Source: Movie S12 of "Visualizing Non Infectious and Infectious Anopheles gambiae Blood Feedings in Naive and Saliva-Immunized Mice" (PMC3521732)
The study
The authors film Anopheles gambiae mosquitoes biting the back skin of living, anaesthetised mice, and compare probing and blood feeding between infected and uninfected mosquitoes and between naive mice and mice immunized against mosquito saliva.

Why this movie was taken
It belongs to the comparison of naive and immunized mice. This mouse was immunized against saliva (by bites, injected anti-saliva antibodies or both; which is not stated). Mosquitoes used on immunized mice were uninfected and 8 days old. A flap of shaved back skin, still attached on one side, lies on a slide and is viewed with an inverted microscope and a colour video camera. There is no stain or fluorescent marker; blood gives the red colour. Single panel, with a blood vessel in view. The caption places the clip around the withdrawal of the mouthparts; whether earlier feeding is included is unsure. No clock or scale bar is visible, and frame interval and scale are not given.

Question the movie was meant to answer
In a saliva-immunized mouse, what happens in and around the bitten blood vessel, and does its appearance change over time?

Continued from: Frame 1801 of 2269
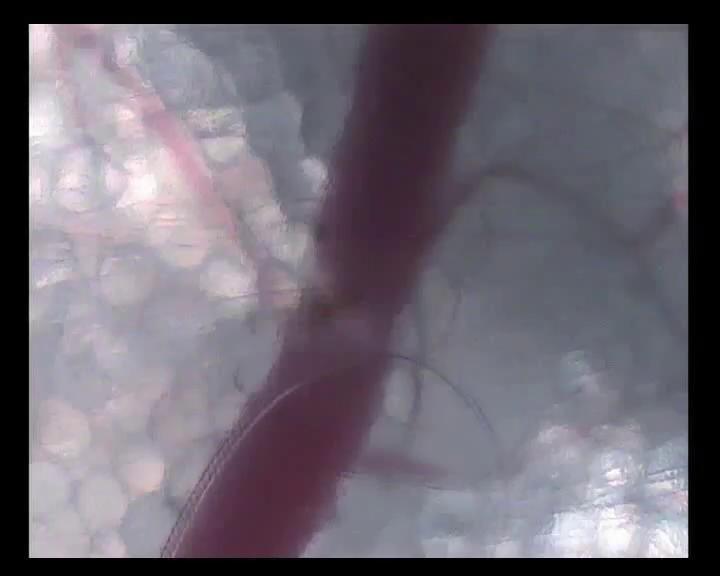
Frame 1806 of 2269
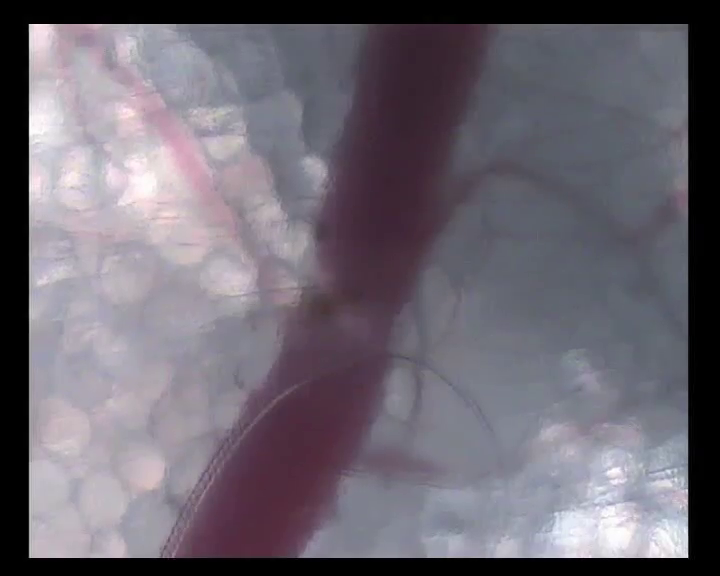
The mouse takes its first breath after the pause. The flap makes the start of its usual small twitch, carrying the main vessel, arching branch, spindle and fat together, so none of these slight displacements reports altered perfusion. The fat beside the vessel looks crisper than a moment ago, as does detail everywhere, which is a change in image quality.

The probable fascicle's brownish end stays at the wall and rides with the tissue. A slight tilt of the thin line beside it is no larger than the tissue motion, so it does not show withdrawal or probing.

The main vessel stays filled on both sides of the pale, notched stretch, the small vessel in the fat keeps its course, and no blood spreads outside. Flow remains unresolved.

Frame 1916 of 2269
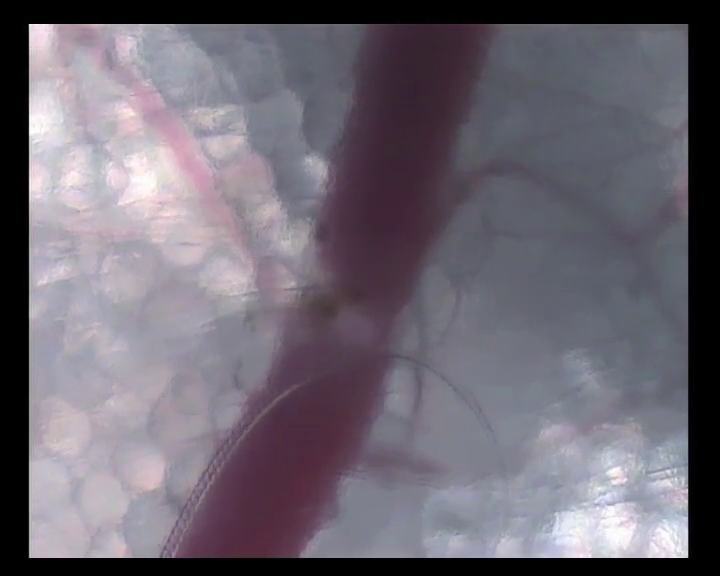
A pale rounded body grows in or over the bitten stretch of the main vessel. At the start of the interval it is a faint patch beside the probable fascicle's end; by the end it is distinct and about a third of the vessel's width across. The red-cell column lightens there steadily, while the vessel above and below keeps its density and the flap shows only its regular breathing twitches, so a change of light or focus explains it poorly.

A platelet-rich plug at a puncture could look like this, pale because it excludes red cells. In other work, Anopheles saliva blocks platelet aggregation, and blood taken from mice immunized against one of its proteins, apyrase, contained platelet aggregates [PMC11410810]; antibodies could therefore favour a plug here. A fat cell or connective tissue pressed over the lumen is the main alternative, since the body is close to a fat cell in size. I cannot separate them.

The probable fascicle stays at the wall and has neither clearly advanced nor withdrawn. The one-sided dent keeps its depth, without delayed constriction elsewhere and without bleeding. Flow remains unresolved.

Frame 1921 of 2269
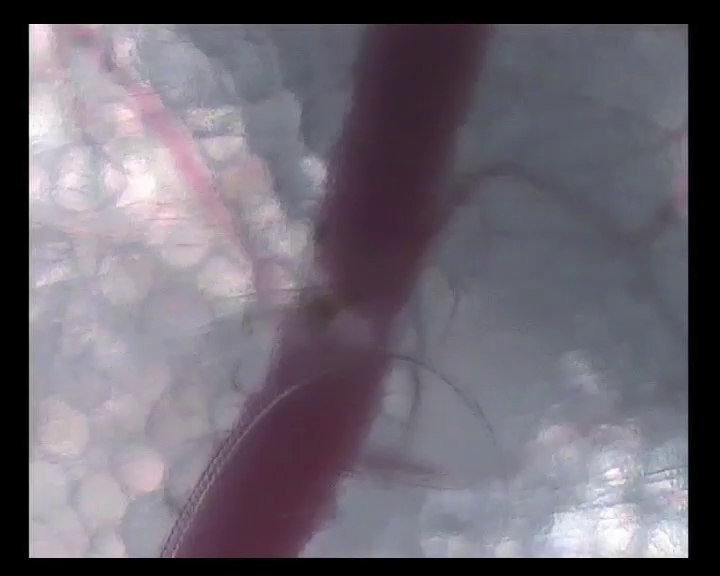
The vessels show no clear response over these few frames. The small vessel in the fat looks marginally slimmer and crisper, but the fat-cell borders around it sharpen too and the whole patch shifts slightly with it. Flap movement and focus therefore explain the change better than smooth-muscle constriction. Its red-cell column stays continuous, with no gap or clump travelling along it.

The small vessel can now be followed down to where the probable fascicle crosses the fat, just short of the main vessel. It may pass beneath the line or join the main vessel there, so the mouthpart, if it is one, could be pressing on or probing this branch rather than only the large vessel. No puncture of either is visible.

The dark end stays at the main vessel's wall beside the pale rounded body, slightly less distinct but not retracted. No blood spreads around it, and withdrawal and flow remain unresolved.

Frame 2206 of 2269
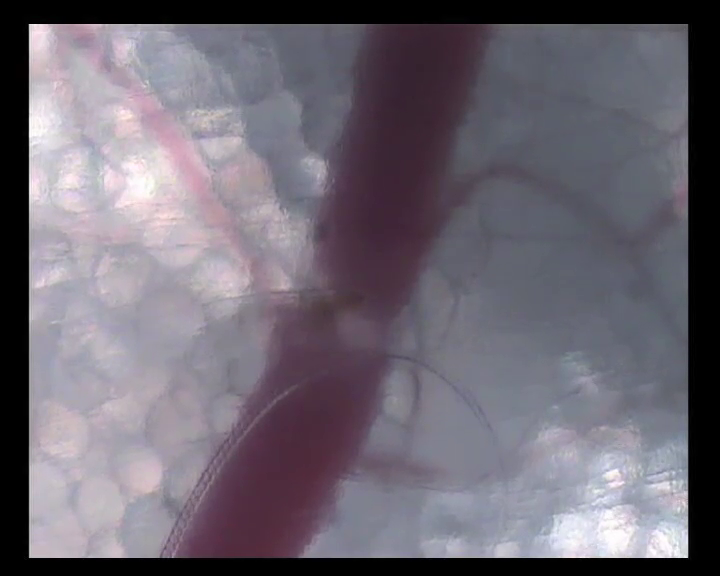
The pale body at the bite site keeps growing, and the vessel stretch around it loses red-cell density. By the end it covers close to half of the vessel's width and is brighter than before, while the vessel farther along in both directions is unchanged. A growing platelet plug would do this; fat sliding over the lumen would too, but the fat beside the fascicle slides away from the vessel meanwhile and the pale body does not go with it, which weakens that alternative.

The tissue pushed in earlier relaxes. From the start of the interval to about frame 2100 the fat beside the entry drifts back to where it lay before the mouthparts moved, and the wall just below the probable fascicle moves outward past its former line. That margin also reddens. Blood may be pushed into this side of the lumen around the obstructed part, or a little may have collected beside the wall; no broad red halo spreads into the fat. Just above, the dent persists.

The fat's return could mean that the mosquito's push has eased. The fascicle's brownish end is still at the wall, its visibility varying with small movements and focus, so a completed withdrawal is not seen. Flow remains unresolved.

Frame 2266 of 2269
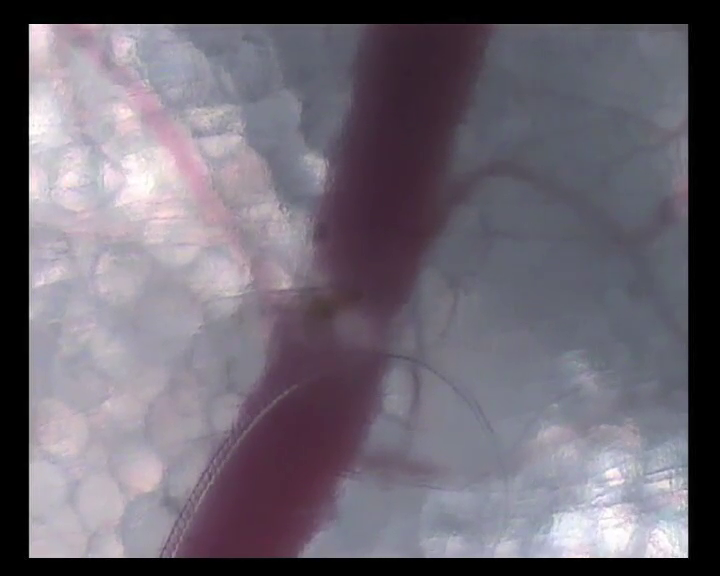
The main vessel ends the clip wide and densely filled on either side of the bite, but the bitten stretch itself carries a pale body about half the vessel's width across that is still brightening. This is compatible with a platelet-rich plug partly filling or covering the lumen; displaced fat or connective tissue is not excluded, and the movie cannot show whether blood still passes it.

The redder fat-side margin below the probable fascicle persists but doesn't clearly grow. This gives no support to continued bleeding there; blood displaced within the lumen or a small, stable collection beside the wall both remain possible.

The fascicle's brownish end looks more compact and its reach over the vessel is fainter, but its appearance has alternated, so small flexing or focus shifts explain this better than withdrawal. The breathing twitches continue. The small vessel in the fat softens and sharpens with its neighbours, without emptying.

General constriction and gross leakage are therefore not visible, whereas a local plug is a real possibility. Mild plasma leakage, antibody binding and blood flow cannot be judged, and I did not see a completed withdrawal.

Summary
Living mouse skin carries a broad vessel, probably a venule or small vein, through fat and loose connective tissue. Packed red cells make it dark. A blurred brownish structure with a dark end, probably the mosquito's fascicle, lies over it from frame 1; mouthparts look brown in the study's other recordings. In other work, mosquito saliva limits clotting, platelet aggregation and constriction, and antibodies could block those proteins or trigger inflammation.

To about frame 1590 the vessel stayed full and kept its calibre, and the fascicle stayed still. The flap twitched briefly about every 44 frames, most likely with breathing. From about 1593 to 1613 the dark end pulled back to the fat-side wall and dragged fat with it, then pushed forward again by about 1640. The wall was indented there and the red-cell column became about a tenth narrower.

At 1677 the flap jumped by nearly a third of the vessel's width and swung back, and no breathing twitch followed until about 1809, so a gasp or body twitch is likely. From about 1690 a pale rounded body grew beside the fascicle, reaching about a third of the vessel's width by 1925 and half by 2266. The dragged fat slid back over about 1920–2100, and the fat-side margin below the fascicle bulged and reddened to about 2210. Times are frame numbers because the frame interval is unknown.

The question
The movie answers partly. The bitten vessel does change, but locally and only after the mouthparts move. Compare 1–1580, a fairly even column, with 1640–1668, a one-sided dent, and 1916, 2206 and 2266, where the column pales around a growing body. The vessel above and below keeps its density, with no general constriction or spreading haemorrhage. Mechanical traction best explains the dent. A platelet-rich plug fits the slow paling, but overlying fat or connective tissue cannot be excluded.

A puncture, completed withdrawal and blood flow were not resolved. Without a matched naive mouse or an antibody marker, the change cannot be attributed to immunization.

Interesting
1. A pale body grows steadily at the bite site (about 1690–2266) while the vessel elsewhere is unchanged. I am fairly sure of the growth, and have low to moderate confidence that it is a platelet plug. Mice immunized against Anopheles apyrase give mosquito blood meals containing platelet aggregates [PMC11410810], so blocked saliva is a plausible cause. Labelled platelets and fibrin, with lipid staining to exclude fat, in naive and immunized mice, would test it.

2. The fascicle pulls back and pushes in again within about 50 frames (1593–1640), and the dent begins then and outlasts the flap's jump. The stylets may still hold the wall, or may have injured it. I am fairly sure of the movement and less sure of the cause. Imaging wall and collagen through complete withdrawal would help.

3. The fat-side margin bulges and reddens (about 2000–2210) as the middle of the column pales, then stops. Blood may be displaced around an obstruction inside the lumen, or a little may have leaked and stayed confined. Confidence is low to moderate because the fat there also moved. A fluorescent plasma tracer with labelled red cells would show whether blood is inside the wall and moving.

